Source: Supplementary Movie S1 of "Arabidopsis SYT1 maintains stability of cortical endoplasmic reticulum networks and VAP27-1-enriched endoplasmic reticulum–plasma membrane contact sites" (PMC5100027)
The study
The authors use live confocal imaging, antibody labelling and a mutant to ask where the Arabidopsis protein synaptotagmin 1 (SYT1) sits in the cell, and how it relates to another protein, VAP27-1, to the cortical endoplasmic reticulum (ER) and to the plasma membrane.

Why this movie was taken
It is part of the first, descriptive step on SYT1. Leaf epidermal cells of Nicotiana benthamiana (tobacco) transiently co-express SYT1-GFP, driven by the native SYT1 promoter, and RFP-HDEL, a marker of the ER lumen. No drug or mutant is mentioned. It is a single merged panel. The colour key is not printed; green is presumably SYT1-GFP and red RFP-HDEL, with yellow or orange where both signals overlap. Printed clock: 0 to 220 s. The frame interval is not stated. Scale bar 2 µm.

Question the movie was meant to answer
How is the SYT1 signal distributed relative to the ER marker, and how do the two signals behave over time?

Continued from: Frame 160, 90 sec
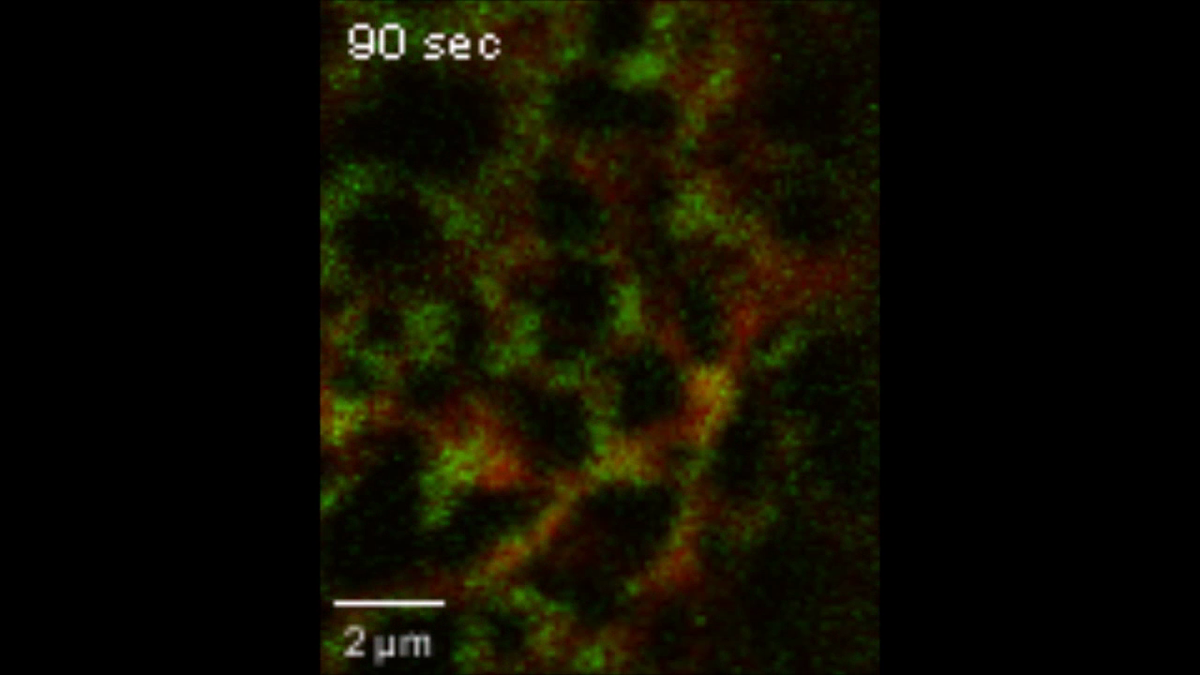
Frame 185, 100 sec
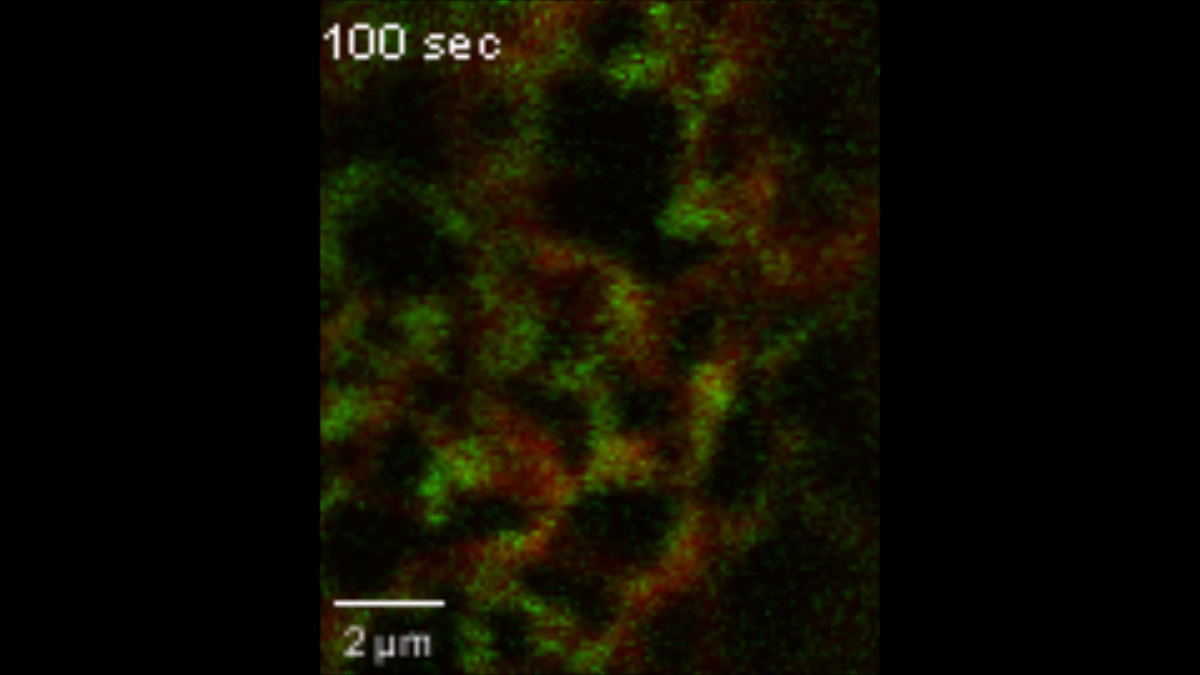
The ER dismantles the bridge across the upper mesh: its RFP-HDEL strand disappears, leaving one opening about 2-3 µm across, while lumen marker gathers along the roof of the central mesh and dimly fills its interior. A bridging tubule that detached and retracted, or slid down into the roof, would explain both changes, though focus could contribute.

SYT1 outlasts these changes. The patch bordering the enlarged mesh stays as its edge is exposed, with RFP-HDEL mostly on its far side. The right flank of the central mesh holds its site but now overlaps more lumen marker, whereas the junction farther right loses RFP-HDEL, keeps SYT1 and narrows. Such opposite changes at two persistent domains are hard to explain by a single focus shift.

Lower down, the tubule bends again as the neighbouring lumen wedge extends to meet it, so its straightening was brief, probably because a new side connection or changed pull altered the tension. The adjoining SYT1 domain and its tail remain.

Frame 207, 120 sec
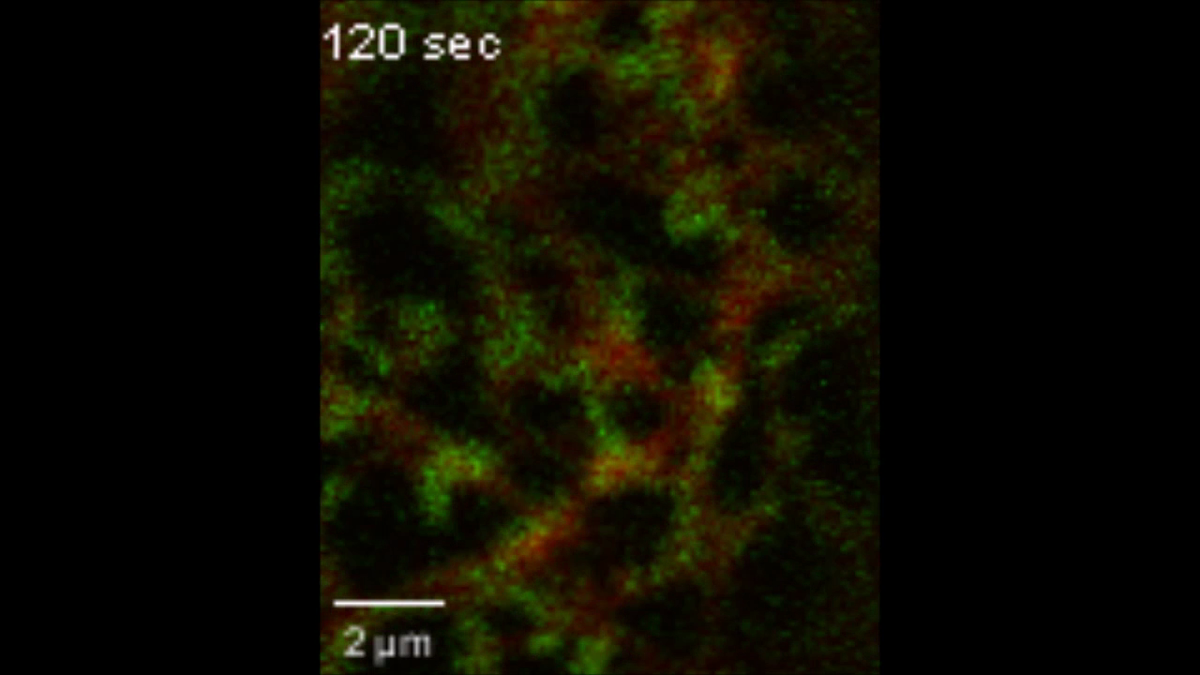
The ER lumen is rerouted along a diagonal while SYT1 domains keep their sites. The wedge of RFP-HDEL beside the lower-left domain drains within 10 seconds, and a lumen-rich strand appears through the junction below the central mesh to the SYT1-rich junction on its right, which gains a second strand toward the upper right. These may be new or widened tubules following an actin track, though nothing here labels actin.

A sheet briefly fills part of the bottom mesh and is gone 10 seconds later, as lumen marker concentrates in the tubule beside it. That mesh's right wall loses RFP-HDEL and keeps weaker, speckled SYT1. Faint ER also divides the upper mesh again.

The lower-left domain and its tail, the left spot, the left flank and both junctions persist. So does the central mesh's right flank: its SYT1 weakens only slightly, about as much as at the upper junction, although the lumen marker there falls and gathers just below it. The lumen has again moved past a SYT1 site that changes little.

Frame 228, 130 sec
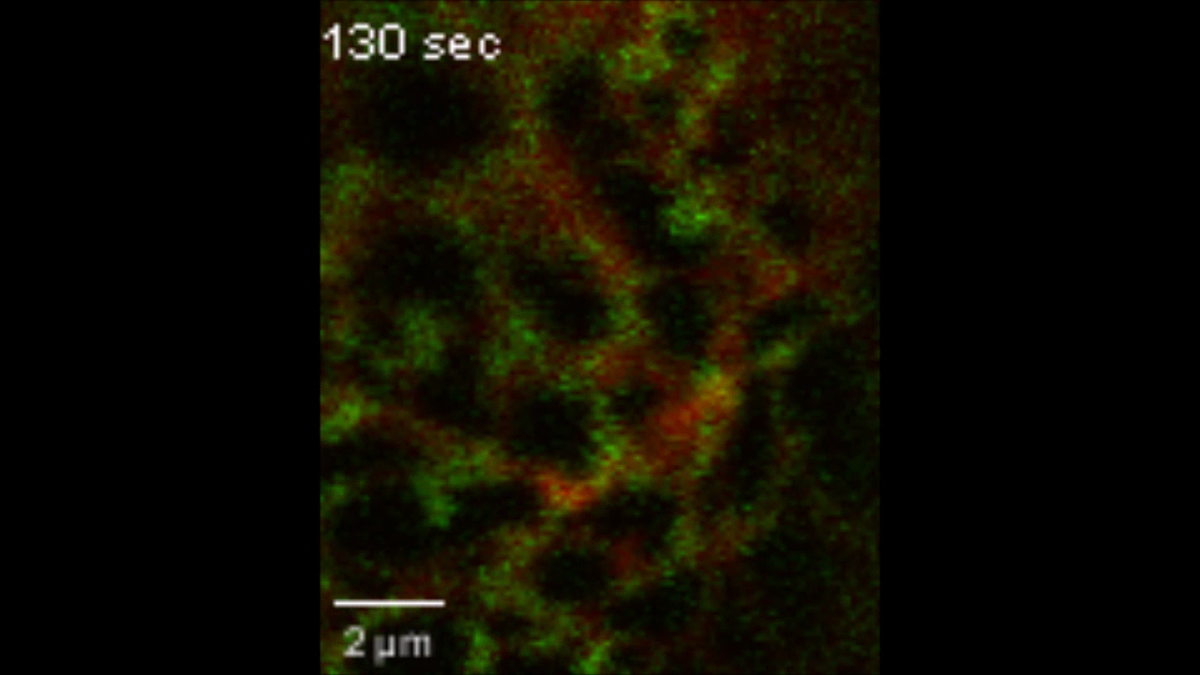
The ER lumen is rerouted again, now into a strand that rebuilds the right side of the central mesh. RFP-HDEL clears from the mesh interior and lines a continuous band from the upper left down to the right flank, so dispersed ER has probably been gathered into a wider tubule, though ER leaving focus could add to the clearing. Below, a lumen-rich sheet spreads between the two SYT1-rich junctions and nearly closes the small mesh there. The tubule toward the lower left loses RFP-HDEL along its length, while lumen concentrates where the strand from the lower-left domain joins it, suggesting that connected ER exchanges its contents.

SYT1 at the right flank, a little weaker, now borders the new strand. The left flank, left spot, both junctions and the SYT1 strand between floor and junction persist. The lower-left domain loses signal on its upper part but keeps its tail, so retention of the site does not fix how much SYT1 it holds.

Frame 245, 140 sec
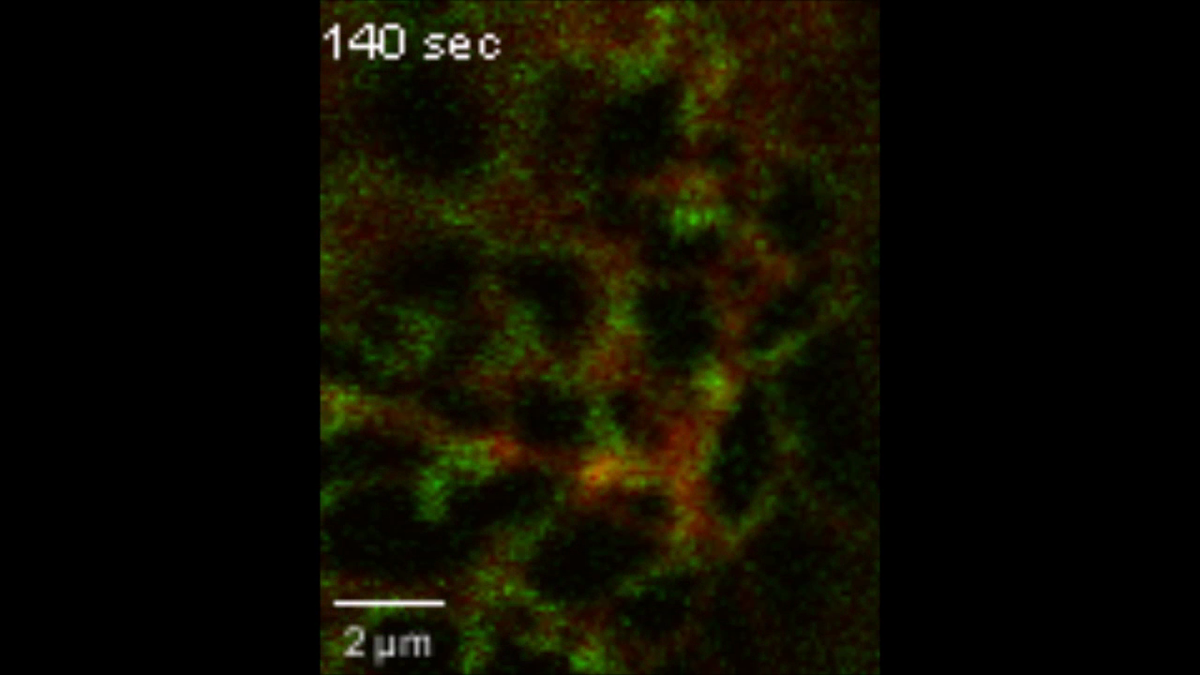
The ER pulls a sagging connection straight: the lumen-rich bend below the central mesh disappears, and a nearly continuous RFP-HDEL strand now runs from the left edge, past the lower-left SYT1 domain, to the SYT1-rich junction. Its brightest point shifts about 0.7 µm onto or beside that junction and overlaps SYT1 strongly. Actomyosin tension or a sliding branch point could do this. The sheet between the two junctions meanwhile narrows and extends downward along the right wall of the bottom mesh, refilling a wall that had lost lumen marker. The RFP-HDEL patch in that mesh is gone, leaving a wider opening.

Higher up, the diagonal lumen band mostly disperses, so it was a transient route, while lumen marker gathers above the upper junction's SYT1 patch, which stays put. SYT1 also persists on both flanks of the central mesh and at the right-hand junction, which loses RFP-HDEL. The lower-left domain regains its upper arm, so its earlier loss was temporary; the left spot becomes more diffuse.

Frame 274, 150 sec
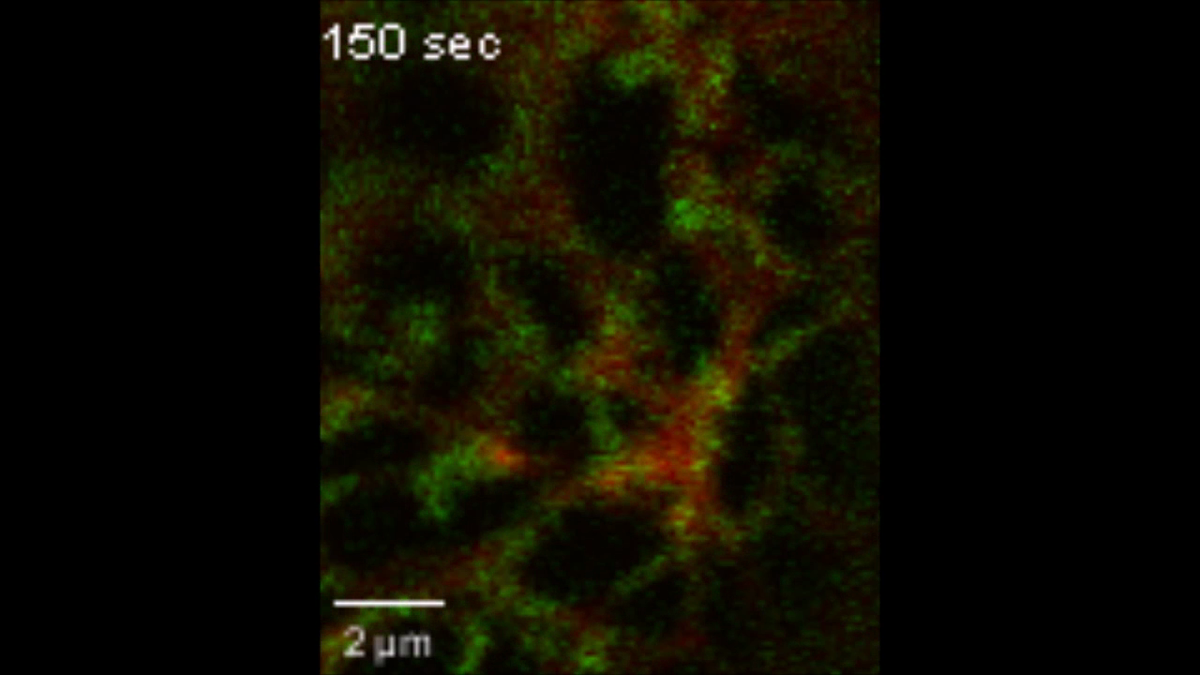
The ER gathers its lumen into one sheet between the two SYT1-rich junctions. At 140 seconds RFP-HDEL was brightest at the lower junction; now that spot is gone and the marker fills a broad triangle to its right, extending up through the right-hand junction along the neighbouring mesh wall. Tubules have probably widened or merged there. The strand to the lower-left domain fades, leaving a compact RFP-HDEL accumulation at the domain's tip, while the tubule running toward the lower left regains lumen. The straightened connection was thus brief, through detachment, thinning or loss of focus.

SYT1 changes less. The lower-left domain, the patches flanking the central mesh and the SYT1 strand above the lower junction persist. The right-hand junction keeps SYT1, but spread into a band with more lumen overlap. The left spot is compact again.

Higher up, ER withdraws from the upper mesh, leaving an opening about 3 µm long, yet the SYT1 patch on its edge remains, again consistent with local retention.

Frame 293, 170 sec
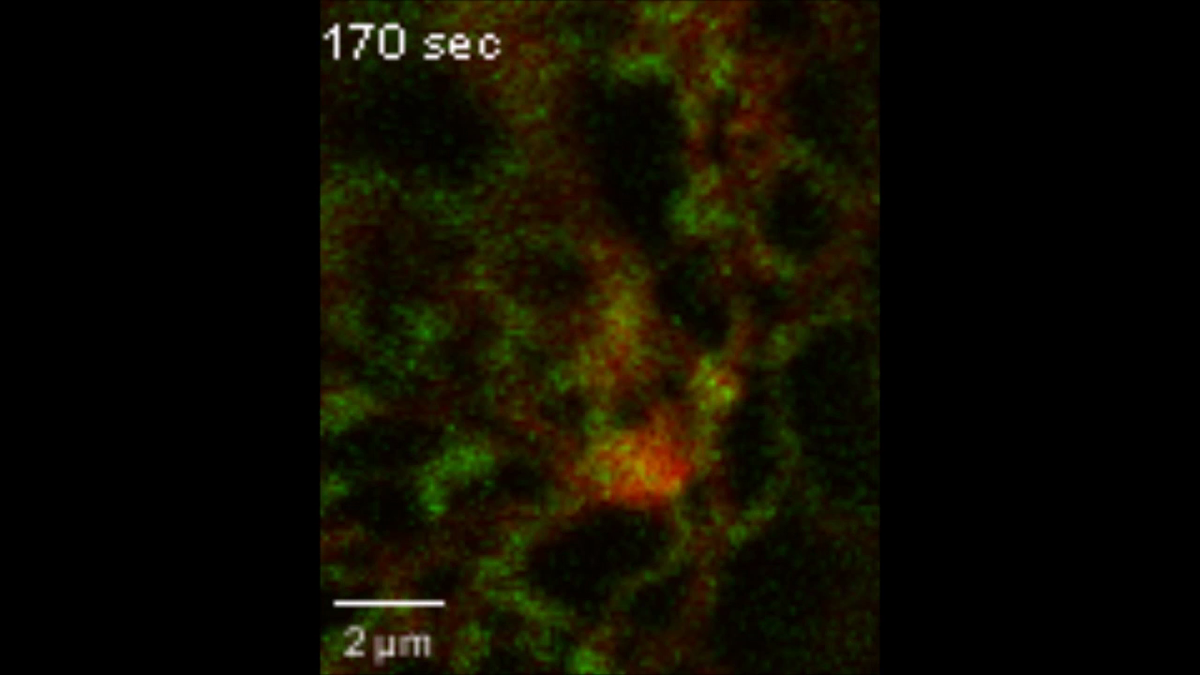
The ER condenses the sheet between the two SYT1-rich junctions into a compact, lumen-rich mass. By 160 seconds RFP-HDEL has concentrated along the roof of the bottom mesh, and 10 seconds later it fills a rounded patch about 2 µm wide. Probably the sheet is contracting as surrounding ER feeds into it: a broad lumen strand reaches it from the upper left at 160 seconds, while the tubule toward the lower left later carries less. A swollen or stacked sheet would look the same.

The patch spreads over the lower junction, where SYT1 and RFP-HDEL now overlap. SYT1 is not simply a bystander here. At the lower junction, and at the central mesh's right flank where lumen also piles up and closes much of the mesh, its signal rises together with the lumen marker, so thicker or stacked ER has probably brought some SYT1 with it. The right-hand junction keeps SYT1 as a compact spot distinct from the sheet.

A lumen strand reaching the lower-left domain from the left edge at 160 seconds fades by 170, and the accumulation at its tip is gone, yet its hooked SYT1 outline remains. The upper junction patch also persists but weakens, and the left spot and left flank look fainter.

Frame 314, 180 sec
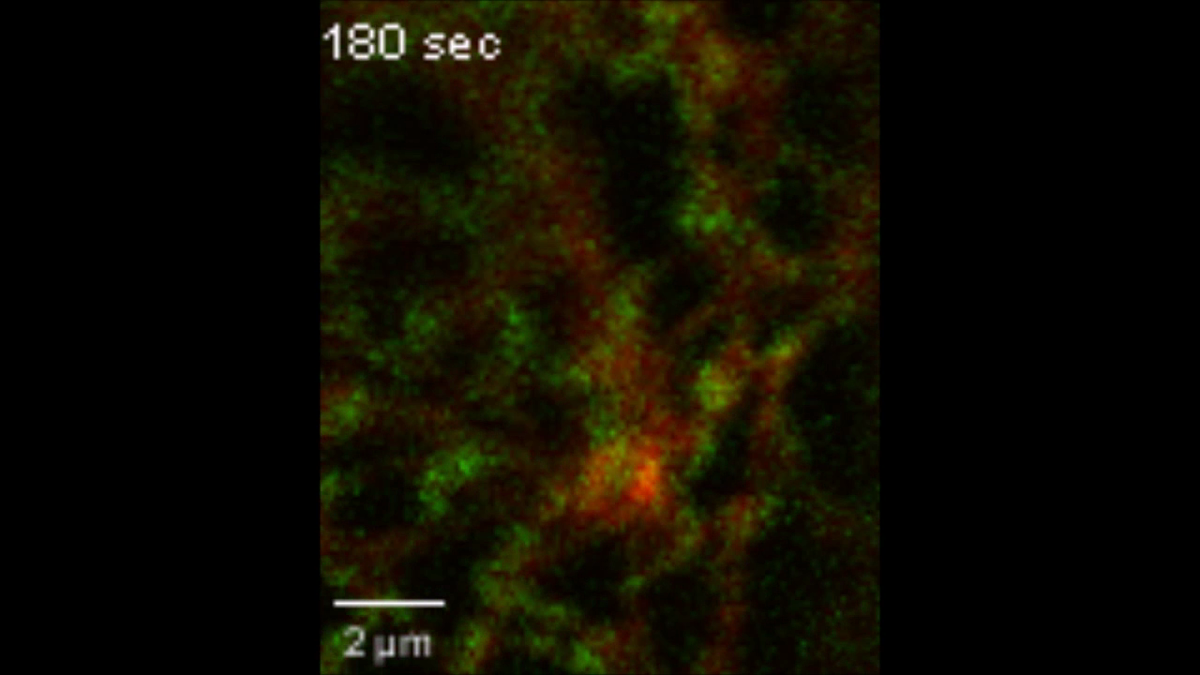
The ER keeps its lumen-rich mass over the lower junction while refilling the strands on the right. The RFP-HDEL patch covers nearly the same area as before, but its bright core shrinks and its centre shifts about 0.3 µm, with dim lumen marker reaching the top of the bottom mesh. On the right, a strand that carried little lumen now shows about twice as much, and a thin tubule crosses the mesh below the upper junction. Lumen has probably entered these strands from connected ER, or actomyosin has moved tubules into place; focus could contribute. The mass itself does not visibly drain, so nothing here shows that it feeds them.

The right-hand SYT1 junction barely moves while the strand to its right shifts toward it and fills with RFP-HDEL. SYT1 also persists at the hooked lower-left domain and at the upper junction, where it spreads a few tenths of a micrometre along the strand to its right. The left flank and left spot change too little to interpret.

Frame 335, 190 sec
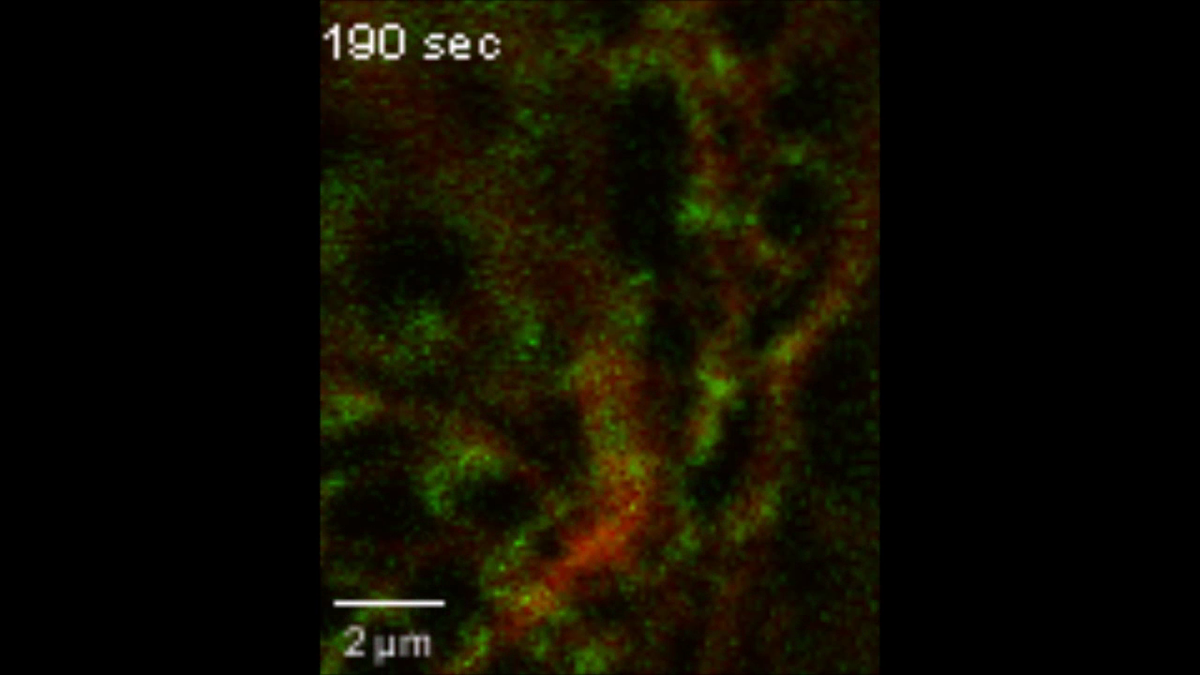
The ER draws its lumen-rich mass out into a curved band. The compact RFP-HDEL core at the lower junction is gone, and the marker now runs about 3-4 µm from there toward the lower left, across part of the bottom mesh. The band covers about as much area as the mass did, so actomyosin has probably stretched the sheet or pulled out a wide tubule, with lumen flowing along it, though ER entering focus could contribute. The band narrows toward its far end, where it overlaps SYT1.

It does not simply refill the old tubule: the SYT1-rich strand running toward the lower left stays beside it, separated by a small gap. Lumen thus takes a new route past a persistent SYT1 site.

The right-hand SYT1 junction also holds but narrows into a streak with less lumen overlap, and the thin tubule above it disappears. The hooked lower-left domain keeps its outline around a clearer opening while gaining RFP-HDEL along its upper edge. The upper junction and left flank persist.

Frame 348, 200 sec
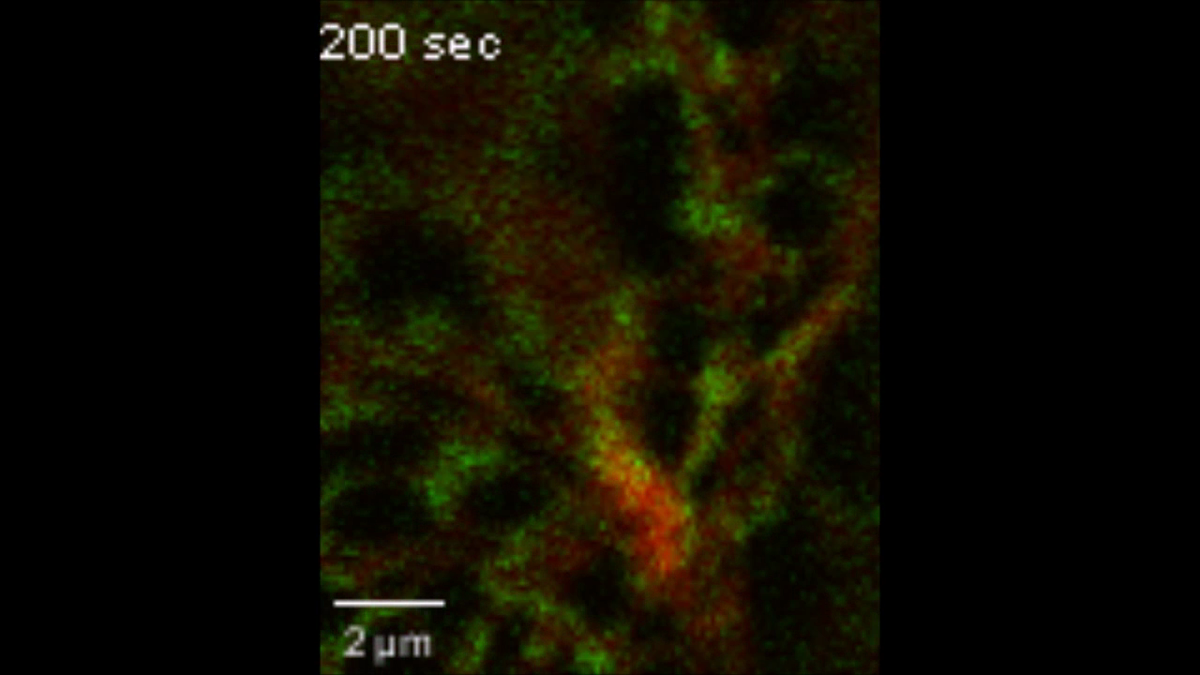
The ER swings its lumen-rich band to a new route. At 190 seconds RFP-HDEL ran toward the lower left; now that arm has emptied and the band, shorter and thicker, slants the other way, its far end nearly 3 µm from the old one. Actomyosin could have dragged the band sideways, or one arm drained while another filled; 10-second sampling cannot separate these, and focus may contribute.

The SYT1 sites around it move much less. SYT1 still overlaps lumen where the band begins near the lower junction, which shifts only slightly. The abandoned SYT1-rich strand remains, though weaker. The right-hand junction also stays, while the SYT1 strand below it thins, straightens and reaches the band's side, carrying some RFP-HDEL. This is probably a tubule under tension linking the two, although contact does not prove fusion.

The lower-left domain persists as its RFP-HDEL edge fades, and the upper junction patch stays in place as a broad spot. The central mesh's left flank is faint and does not clearly change.

